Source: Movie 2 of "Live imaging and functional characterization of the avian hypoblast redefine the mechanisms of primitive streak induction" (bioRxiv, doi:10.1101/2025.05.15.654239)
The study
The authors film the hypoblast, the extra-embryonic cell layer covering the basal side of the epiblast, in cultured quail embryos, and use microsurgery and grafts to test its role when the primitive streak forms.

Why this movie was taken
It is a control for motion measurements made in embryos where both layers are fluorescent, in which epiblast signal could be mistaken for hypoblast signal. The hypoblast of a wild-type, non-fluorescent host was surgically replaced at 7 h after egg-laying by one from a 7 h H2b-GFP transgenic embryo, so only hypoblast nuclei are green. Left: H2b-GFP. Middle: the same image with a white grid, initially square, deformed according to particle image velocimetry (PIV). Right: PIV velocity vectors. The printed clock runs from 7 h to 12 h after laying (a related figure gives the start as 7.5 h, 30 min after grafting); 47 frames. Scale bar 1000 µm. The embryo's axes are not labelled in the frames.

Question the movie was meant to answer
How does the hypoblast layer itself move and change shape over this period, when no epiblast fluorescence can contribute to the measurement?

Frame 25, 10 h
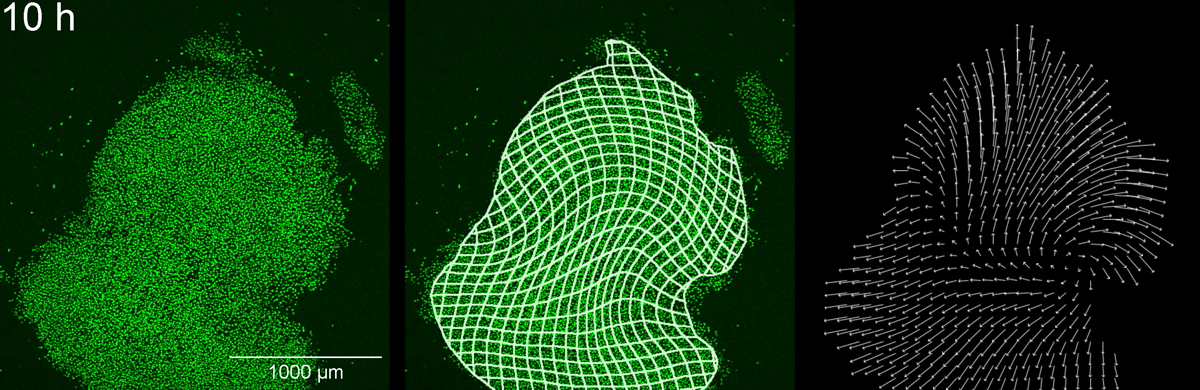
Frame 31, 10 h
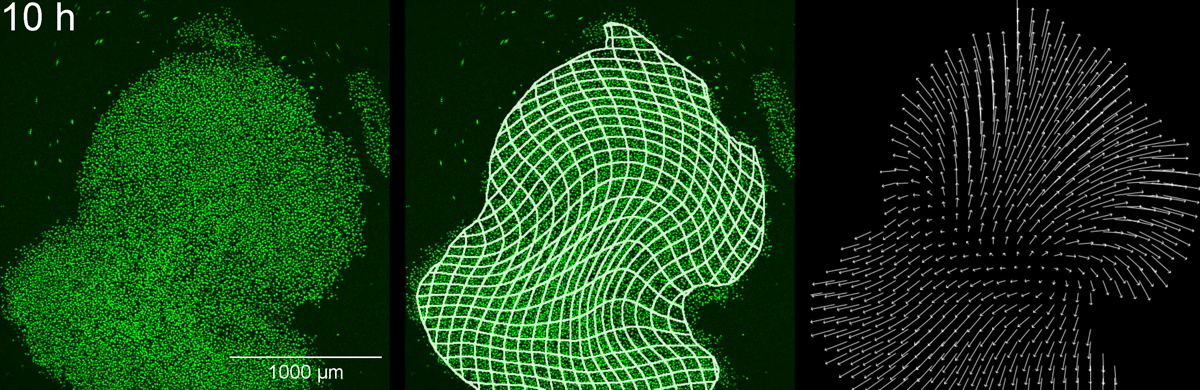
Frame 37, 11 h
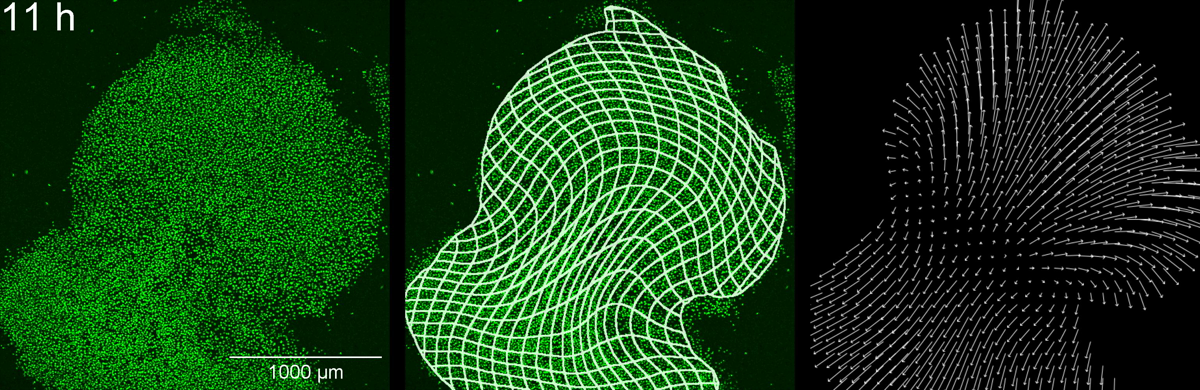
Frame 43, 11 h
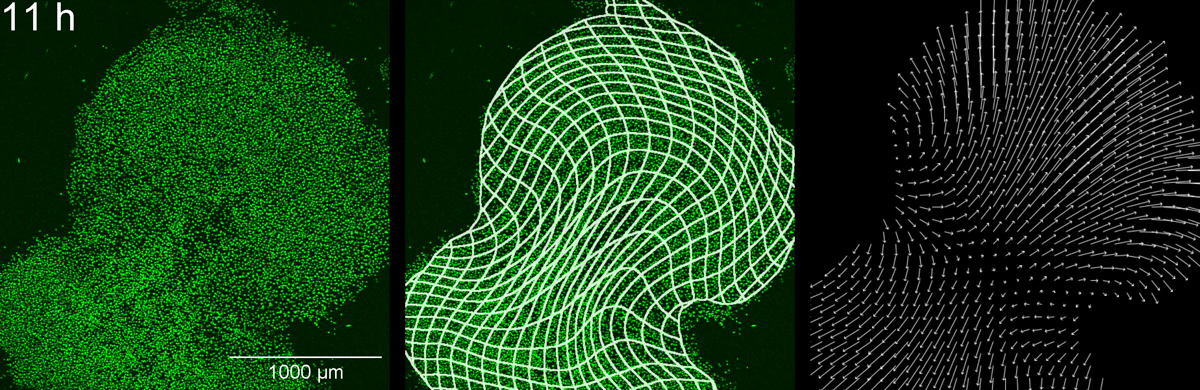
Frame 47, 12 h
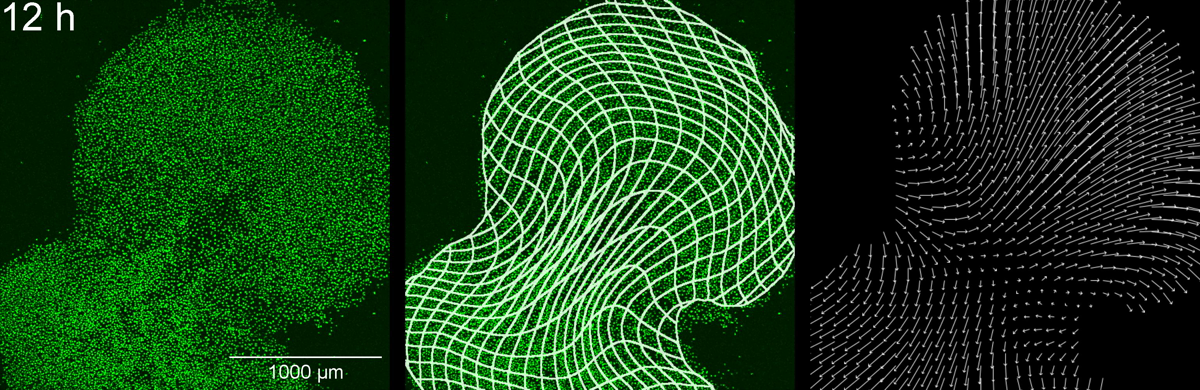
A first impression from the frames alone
A nucleus-poor strip opens obliquely along the axis on which the lobes part and flanks converge: thinning, or entry of unlabelled host cells?. Seen: at 11–12 h a sparse patch grows into an oblique strip, roughly parallel to the drawn-out grid bands. By the last frames both flanks flow toward this region, so pure outward stretching is not the only process acting there. Known: in avian embryos the hypoblast is later displaced by endoblast and by cells derived from the streak. Inference: the strip may be stretched hypoblast, real gaps, or places where non-fluorescent host cells have entered the lower layer. The last two would be missed by smoothed PIV, and any of the three could locally relieve the hypoblast's inhibition of streak formation.

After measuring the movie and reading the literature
Sparse strip is mostly the most stretched hypoblast
In one grafted quail embryo a nucleus-poor strip really does open in the lower layer at 11-12 h, and most of its thinning is accounted for by the measured area growth there, although a modest extra loss of up to about 20% and entry of unlabelled host cells are not excluded.

This control movie shows a fluorescent hypoblast on a dark host, so a dark place could be stretched donor tissue, a gap, or invisible host cells. What would settle host entry, sections with every nucleus stained, cannot be done from the movie, and density could be measured in one embryo only.

The strip is real. By the last frame it is about 600 x 260 um and clearly dimmer than the sheet. Followed as material, its brightness relative to its surround falls from 0.97 to 0.54; the same mask at 29 other places stays at or above 0.97. Nuclei remain scattered through it and no large hole is resolved.

The claim that flanks converge on it does not hold. One of five flank boxes moves toward its place in the image, but relative to the strip all five recede. The tissue narrowed before about 9.5 h while lengthening, and from frame 31 extends along both axes.

Is the strip just stretched? Mostly. My flow reproduces the printed grid. The strip falls almost wholly in the 5% of the sheet with most area growth, and growth of about 2.3-fold in frames 31-47 predicts its brightness to within 2-6%.

Some measurements go the other way. The rest of the sheet is brighter than predicted, the ring round the strip by 26-30%, leaving the strip 16-21% below its neighbours. Adjusted for area growth and starting brightness it is the lowest of 291 control positions, by about 21%, although that adjustment extrapolates; measured from frame 41 the shortfall is 3-4%. Two things explain much of this. Picking the darkest patch in 37 boxes elsewhere gives a median 10-12% deficit, against 13-17% for the strip, and a mask chosen by area growth alone shows no deficit. Smoothed flow also shares the strip's expansion with its ring. I therefore claim that stretching is the main cause, not that it is the whole cause; extra loss of up to about 20% remains possible.

The main point is already in the paper: its area map of this embryo is darkest there and its 12 h still shows the patch, with a central expansion band in its nine-embryo average. What is left is a density budget for one strip.

Host cells slipping between donors without removing them would also raise area and conserve donor signal. Single cells leave the avian epiblast before the streak and endoblast is classically placed at this stage. Nothing measured here requires them, and nothing excludes them. Relief of inhibition is untested and sits poorly with the paper's evidence that the hypoblast induces the streak.

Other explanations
1. Unlabelled host cells inserting between donors (about 12% as a real contributor). For: host is dark, and cells are seen to leave chick epiblast before the streak (PMC4029171). Insertion that conserves donors also gives area growth, so neither PIV nor donor brightness can exclude it. Against: nothing seen requires it; expansion is broad, and the nine-embryo average has a central expansion band too (Fig 1E'). UNTESTED directly.
2. Extra donor loss or tiny gaps (about 7% as a real contributor; as sole cause about 1%). For: strip 16-21% below ring and lowest of 291 after adjustment. Against: comparable to the selection effect in 37 boxes, absent in the area-chosen mask, and no large hole. Simulated deletion of 10, 20, 30 and 50% gives 0.93, 0.83, 0.74 and 0.58, but the undeleted strip already ranks near the bottom with that flow, so this shows response to loss, not a clean detection limit. Loss of half or more, enough to make the strip without stretching, is ruled out by the area growth itself.
3. Focus, bleaching or display artefact (about 1%). Nuclei in the strip stay distinct while their spacing widens; background stable at 26-28. A smooth display curve cannot be excluded.
4. Thin spot in the original graft: not the main cause, strip/ring 0.97 at frame 1.

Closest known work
Source preprint 10.1101/2025.05.15.654239 (opened): same embryo, area growth plotted at the same place; what is left is only a donor-density budget for one strip and the timing (narrowing first, then stretching along both axes). PMC4029171 Voiculescu 2014 (opened, passages): cells leave the chick epiblast before the streak; endoblast partly displaces hypoblast in their model; no labelled-hypoblast density. PMC7058932, 2020 (opened, passages): endoblast starts displacing hypoblast at EGK XIII-XIV, from fixed stages; no strip or density. PMC1852305 (not opened, abstract only): hypoblast transfection method.

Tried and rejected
Nuclear counts: the detector saturates on synthetic spots (true 0.30 per px read as 0.07), so I used fluorescence from frame 31 on. Whole-movie budget: fluorescence per patch rises with area (slope of ln intensity on ln area -0.34; -0.65 to -0.70 from frame 31), so brightness is not strictly conserved; early overlap, division or display scaling are possible, none tested. Hand-drawn strip: only 4 grid cells. Smoothed residual at the 49th-61st percentile looked reassuring but blurs strip with ring; the unsmoothed ranks in a check are less favourable and are the ones I rely on. My earlier statement that losing 10% would clearly stand out is withdrawn. Movie 5 density maps failed.

